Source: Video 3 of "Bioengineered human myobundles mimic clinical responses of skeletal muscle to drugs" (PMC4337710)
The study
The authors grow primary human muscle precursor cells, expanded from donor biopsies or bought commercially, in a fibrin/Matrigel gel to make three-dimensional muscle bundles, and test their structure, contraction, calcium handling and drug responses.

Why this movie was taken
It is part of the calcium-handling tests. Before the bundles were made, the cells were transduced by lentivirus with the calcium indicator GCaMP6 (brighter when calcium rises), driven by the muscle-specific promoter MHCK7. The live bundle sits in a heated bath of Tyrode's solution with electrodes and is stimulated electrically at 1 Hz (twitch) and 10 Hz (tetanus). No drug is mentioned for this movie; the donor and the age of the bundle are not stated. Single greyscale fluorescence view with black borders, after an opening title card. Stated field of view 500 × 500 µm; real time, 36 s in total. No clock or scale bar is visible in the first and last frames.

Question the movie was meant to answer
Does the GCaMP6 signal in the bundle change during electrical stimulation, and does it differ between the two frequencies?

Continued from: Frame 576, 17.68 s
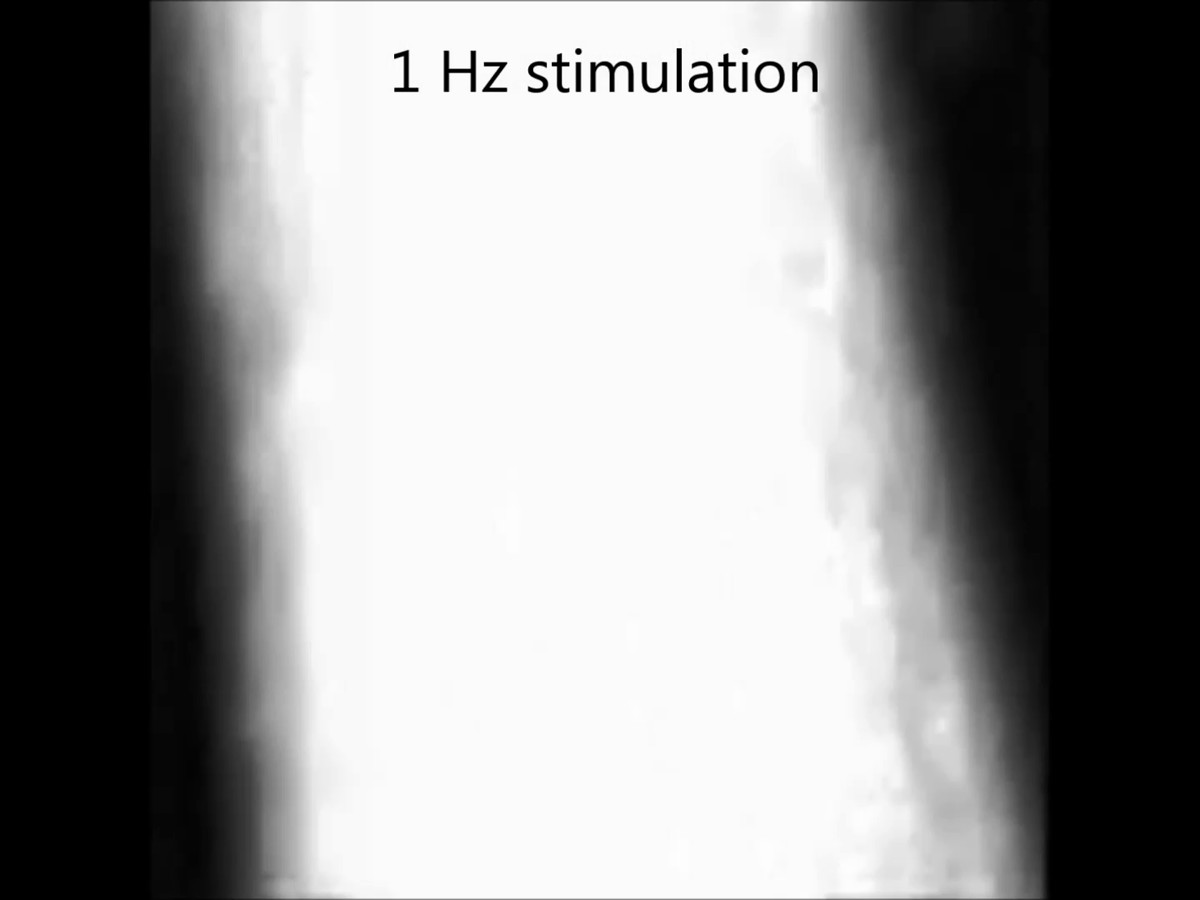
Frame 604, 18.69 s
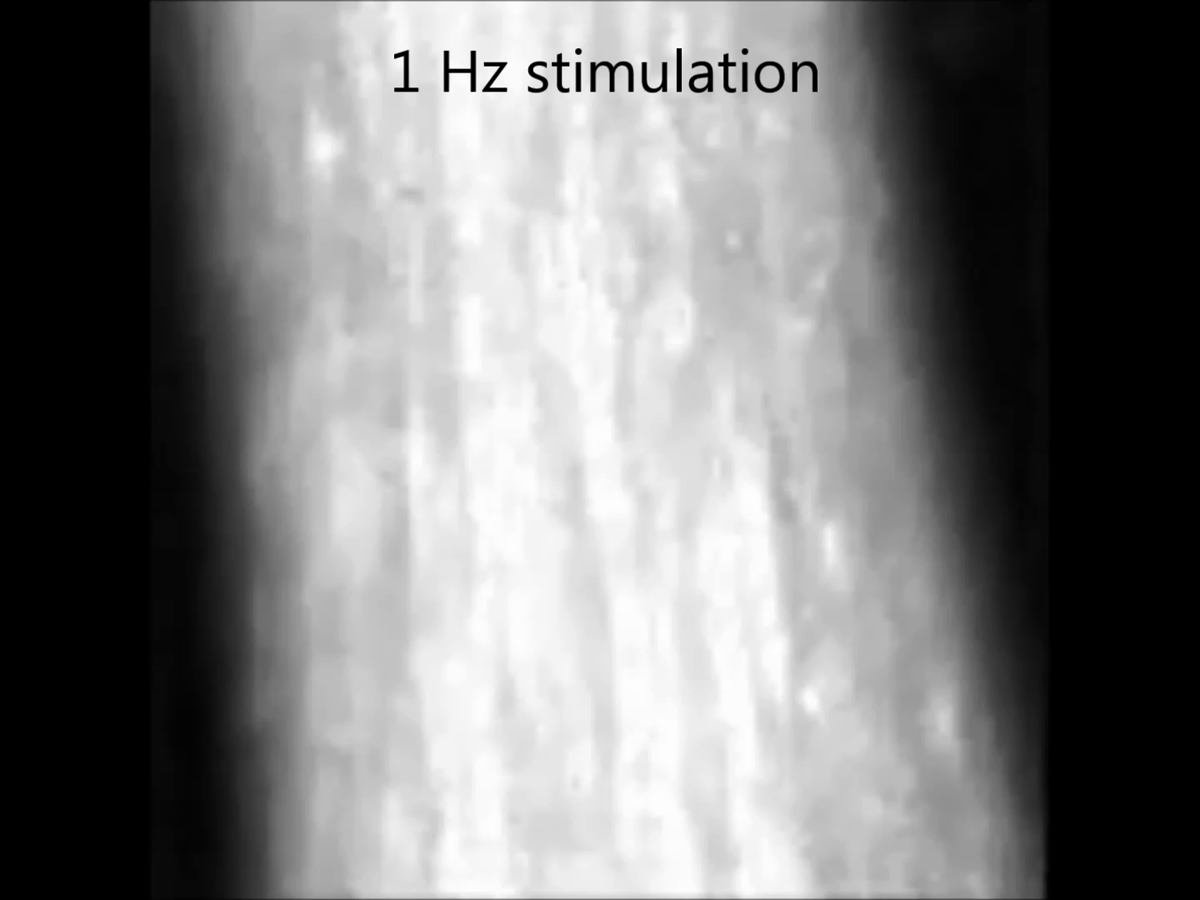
The myotubes have completed a third release-and-clearance cycle and begun a fourth, so calcium continues to follow the 1 Hz pulses. GCaMP6 is still saturated at 17.86 s, drops steeply by 18.00 s, then declines more gradually to its lowest level at about 18.5–18.6 s. That slowing is expected as SERCA and buffers remove calcium and the indicator unbinds, but saturation hides the start of the decay.

By 18.69 s the next release has lifted the whole width together, apparently caught partway up because individual fibres remain visible. The core is brightest, which could reflect thicker tissue or more indicator rather than earlier firing. Landmarks near one margin have barely shifted along the fibre axis, less than at 17.86 s, which fits calcium rising before force develops.

One slender myotube flares at about 18.4 s, while its neighbours are near their low point, and is already fading by 18.65 s. It peaks and falls before the pulse arrives, so it fired independently rather than responding early.

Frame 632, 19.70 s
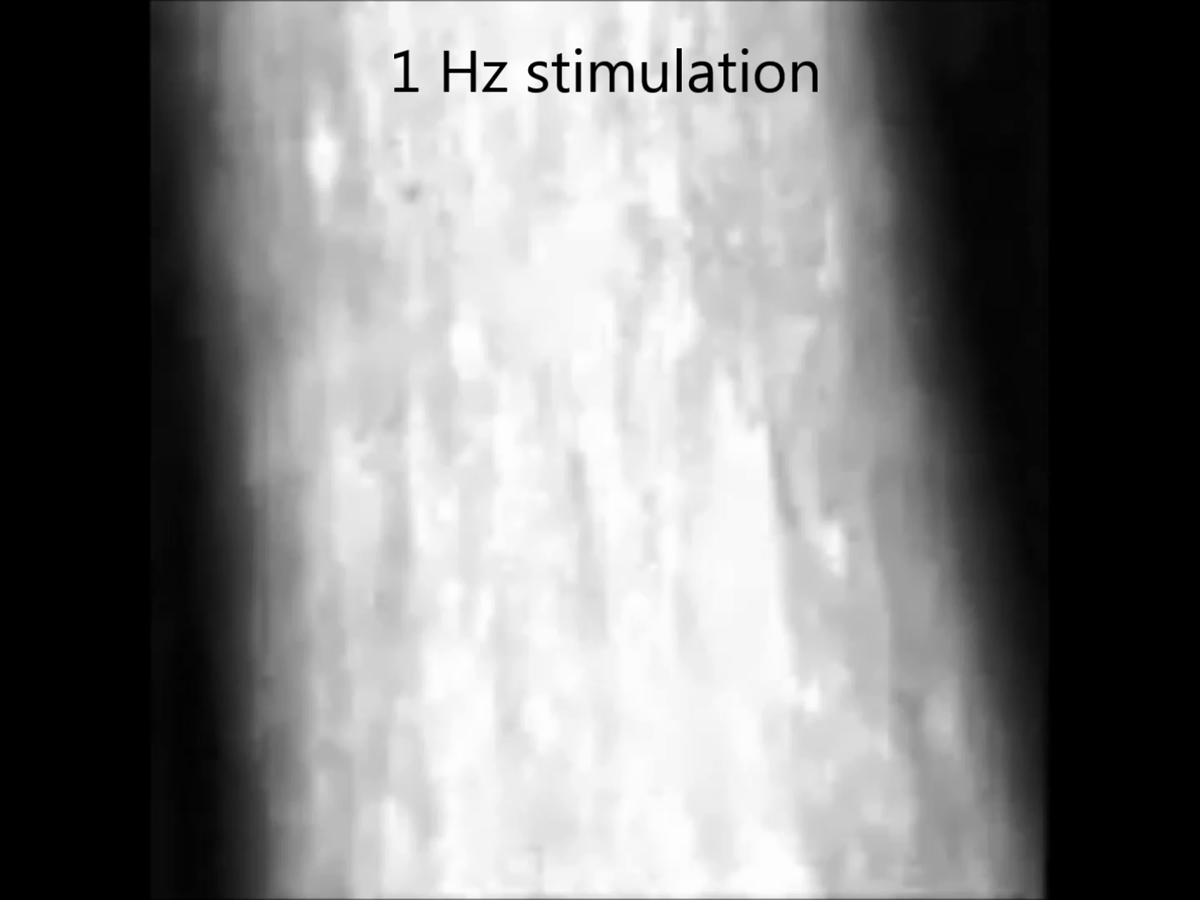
The myotubes have cleared a fourth release and begun a fifth, so calcium is still pulse-locked at 1 Hz. GCaMP6 is caught partway up a tissue-wide rise at both 18.69 and 19.70 s, about one second apart, which is the best timing evidence so far. In between, it saturates at 18.87 s, falls steeply by 19.19 s, then drifts down until just before the next pulse, leaving no build-up between pulses. The brighter second rise need not mean a larger release, since it could simply have been sampled slightly later.

Landmarks near one margin are shifted along the fibre axis at 19.01 s and are back by about 19.2 s, suggesting that the twitch relaxes as troponin C loses calcium.

Slender strips beside that margin brighten late in the cycle while most neighbours dim: one rises from about 19.3 to 19.5 s, its partner at about 19.6 s. The tissue is still by then, so this is probably independent release, about 0.75–0.9 s after the pulse, rather than slow clearance or a focus change.

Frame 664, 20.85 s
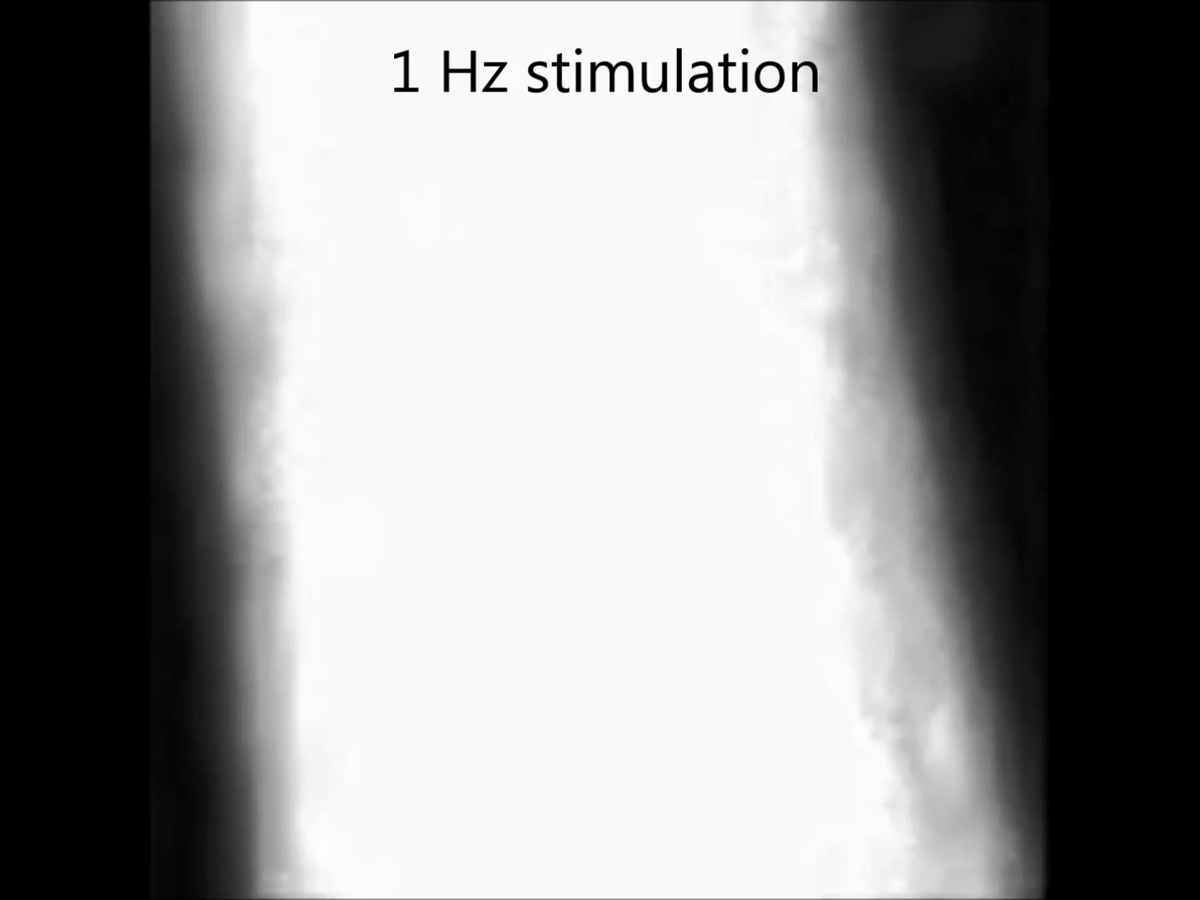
The myotubes complete the fifth 1 Hz release and begin a sixth, still with little carry-over of calcium between pulses. GCaMP6 saturates at 19.88 s, falls steeply by 20.27 s, then sinks only slowly until 20.67 s. The whole core is flooded again by 20.85 s. That onset fits the one-second beat, and the low level before it suggests SERCA and buffers still keep pace.

Calcium again leads movement. A landmark near one margin is shifted along the fibre axis at 19.88 and 20.85 s, when release is saturated, but less at 19.70 s, partway up the rise. Other landmarks drift back between pulses, as expected of a relaxing twitch.

One slender strip near that margin fades until about 20.4 s and then brightens again by 20.67 s while the tissue around it keeps dimming, which fits a fresh independent release rather than slow clearance or simply more indicator. Central strips brighten mildly from about 20.35 to 20.6 s, and a short one nearby stands out at 20.67 s, so independent firing probably continues between pulses.

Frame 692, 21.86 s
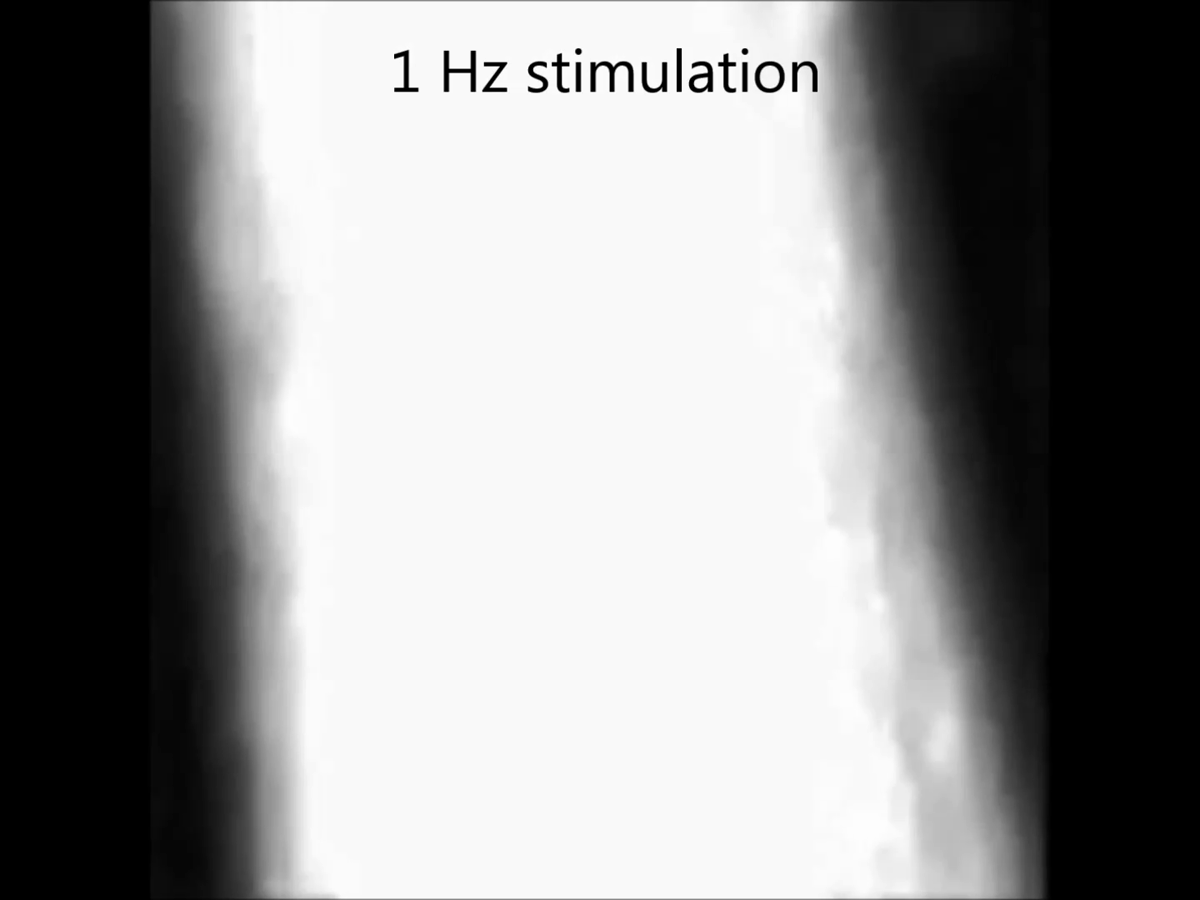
The myotubes clear the sixth pulse-locked release and begin a seventh, so store release and reuptake are still keeping pace at 1 Hz. GCaMP6 remains saturated in the core at 21.03 s, drops steeply by 21.17 s, then declines slowly to its low point at about 21.7 s. The whole core floods again by 21.86 s, about one second after the previous flooded state. Landmarks drift back along the fibre axis from 21.03 to 21.35 s, as expected of a twitch relaxing while calcium falls.

The slender strips near one margin give their clearest rebound yet. One is low from 21.25 to 21.45 s, flares at 21.54–21.61 s and is fading by 21.7 s, with its partner following at about 21.7 s. This is a complete rise and fall between two pulses while landmarks stay still, so it is independent release rather than slow clearance, more indicator or movement through focus. It begins about 0.75 s after the pulse. A short strip in another part of the core brightens at 21.68 s, probably another local release.

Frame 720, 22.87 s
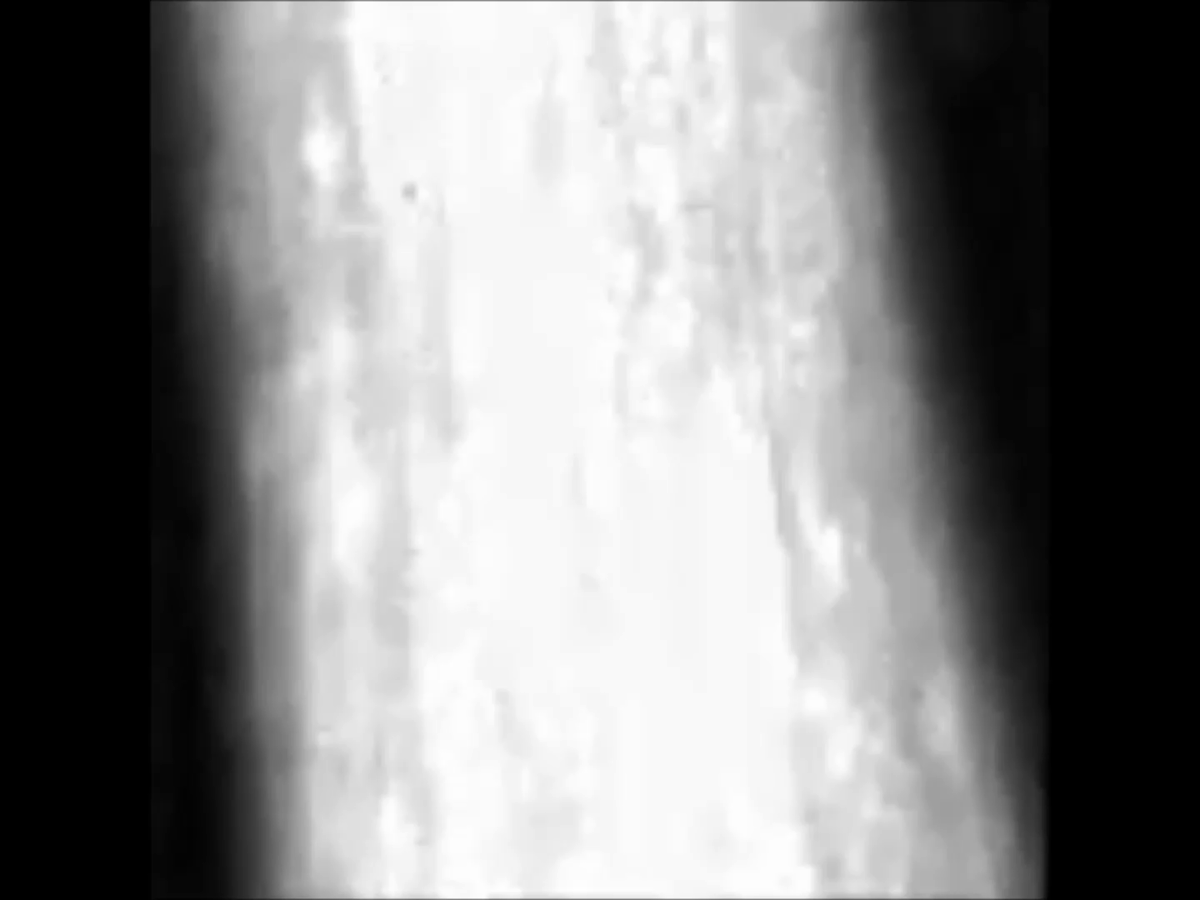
The myotubes clear the seventh pulse-locked release and begin an eighth, still in step with 1 Hz. GCaMP6 remains saturated in the core at 22.04 s, falls steeply by 22.18 s and levels off by about 22.3–22.5 s. By 22.87 s the whole width has risen together, with the core nearly flooded but fibres still distinguishable elsewhere. The 1 Hz caption is gone by 22.69 s, yet this release arrives about on the beat, so pacing probably continues.

A small landmark drifts back along the fibre axis from 22.04 to 22.36 s, then shifts slightly again at 22.87 s, as expected of a twitch that relaxes and restarts with each calcium release. The movement is about 15 µm per twitch.

Between pulses, the slender strips near one margin fade until about 22.5 s and brighten again from 22.6 s, repeating the earlier rebound at the same delay after the pulse. Separate strips in the opposite half also brighten then, while most tissue stays low. The tissue is not moving at that point, so independent release probably continues.

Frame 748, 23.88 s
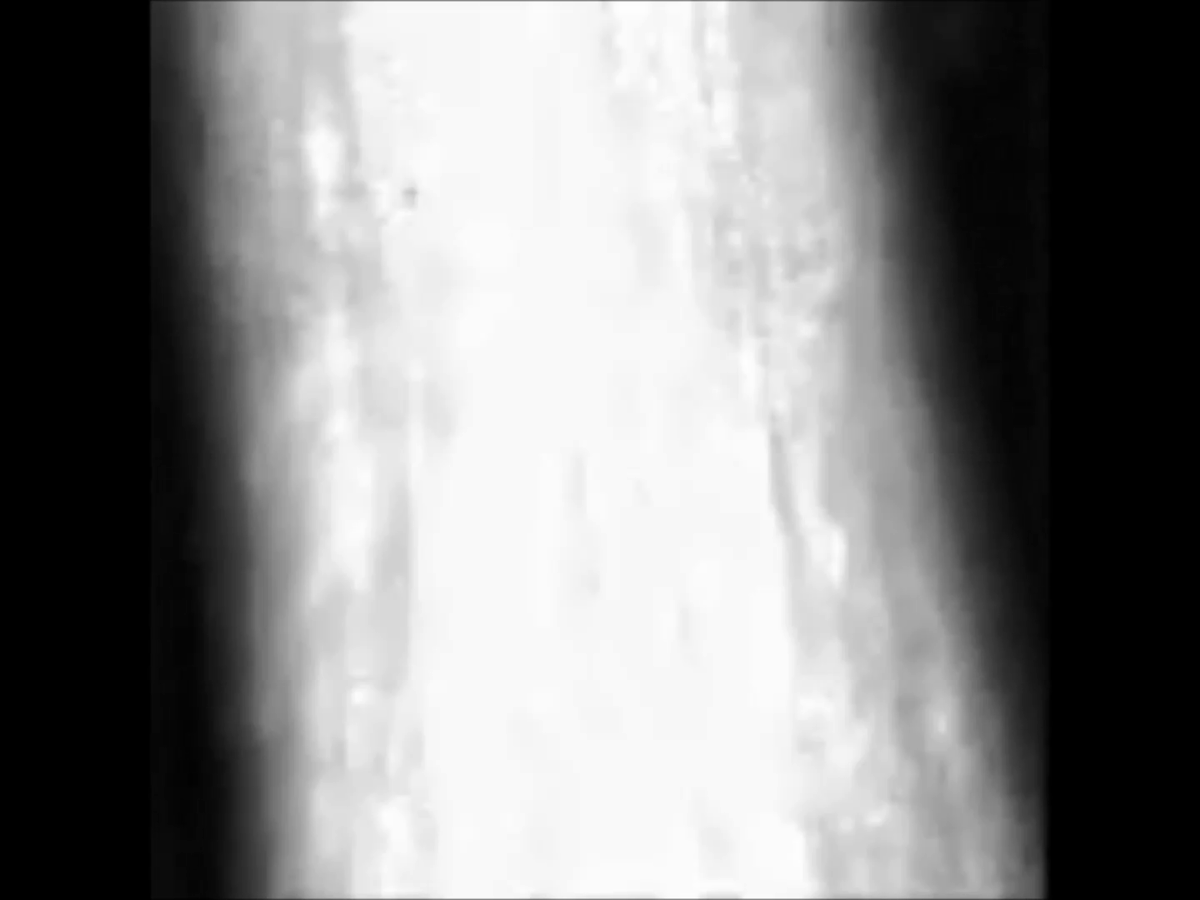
The myotubes clear the eighth release and begin a ninth, still on the one-second beat more than a second after the 1 Hz caption went. Pacing therefore almost certainly continues, since unstimulated fibres never fired together like this. GCaMP6 saturates across the core at 23.05 s, drops steeply by 23.19 s, sinks slowly to its low point just before the next pulse and is nearly flooded again by 23.88 s. SERCA and buffers show no sign of falling behind.

Movement lags calcium: calcium floods the tissue within about 0.07 s of its onset, landmarks reach their largest shift about 0.1–0.2 s after it and are back by about 0.45 s. A small landmark is accordingly still shifted at 23.19 s, while the signal is halfway down, and shifts again at 23.88 s.

A slender strip near one margin fades until about 23.6 s and brightens again from 23.70 s, late in the cycle as before. Since the tissue has already stopped moving, such regular timing suggests that each pulse resets the strip's own rhythm. A central strip brightening at 23.56 s fits independent release.

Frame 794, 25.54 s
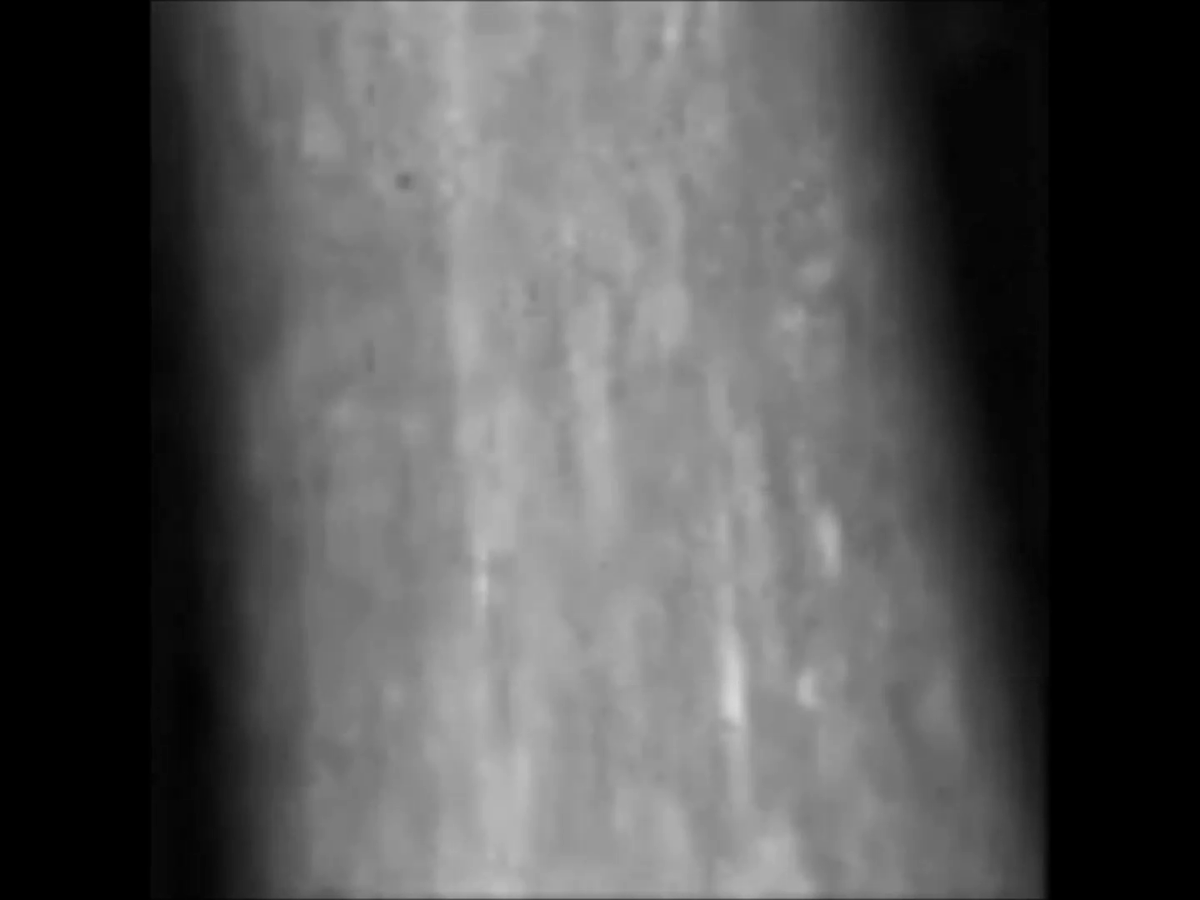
The myotubes clear the ninth release, then fire and clear a tenth, so they are still responding at about 1 Hz, with no sign of the fusion expected at 10 Hz. GCaMP6 is partway down at 24.17 s, low at 24.42 and 24.71 s, saturated almost to both margins at 25.00 s and low again by 25.54 s. The low level is no higher than in earlier cycles, which suggests that SERCA and buffers still keep pace. The wider saturation at 25.00 s need not mean a larger release, since 23.88 s was probably caught before the peak.

Force again seems to lag calcium: a small landmark is still shifted along the fibre axis at 24.17 and 25.25 s, as the signal falls, and is back by 24.42 and 25.54 s, as expected of a relaxing twitch.

A short central strip stands out at 24.71 s, probably another independent release. The slender strip near one margin is prominent at 24.42 s, dims until about 24.65 s and brightens again by about 24.8 s, so it too has released again before the next pulse.

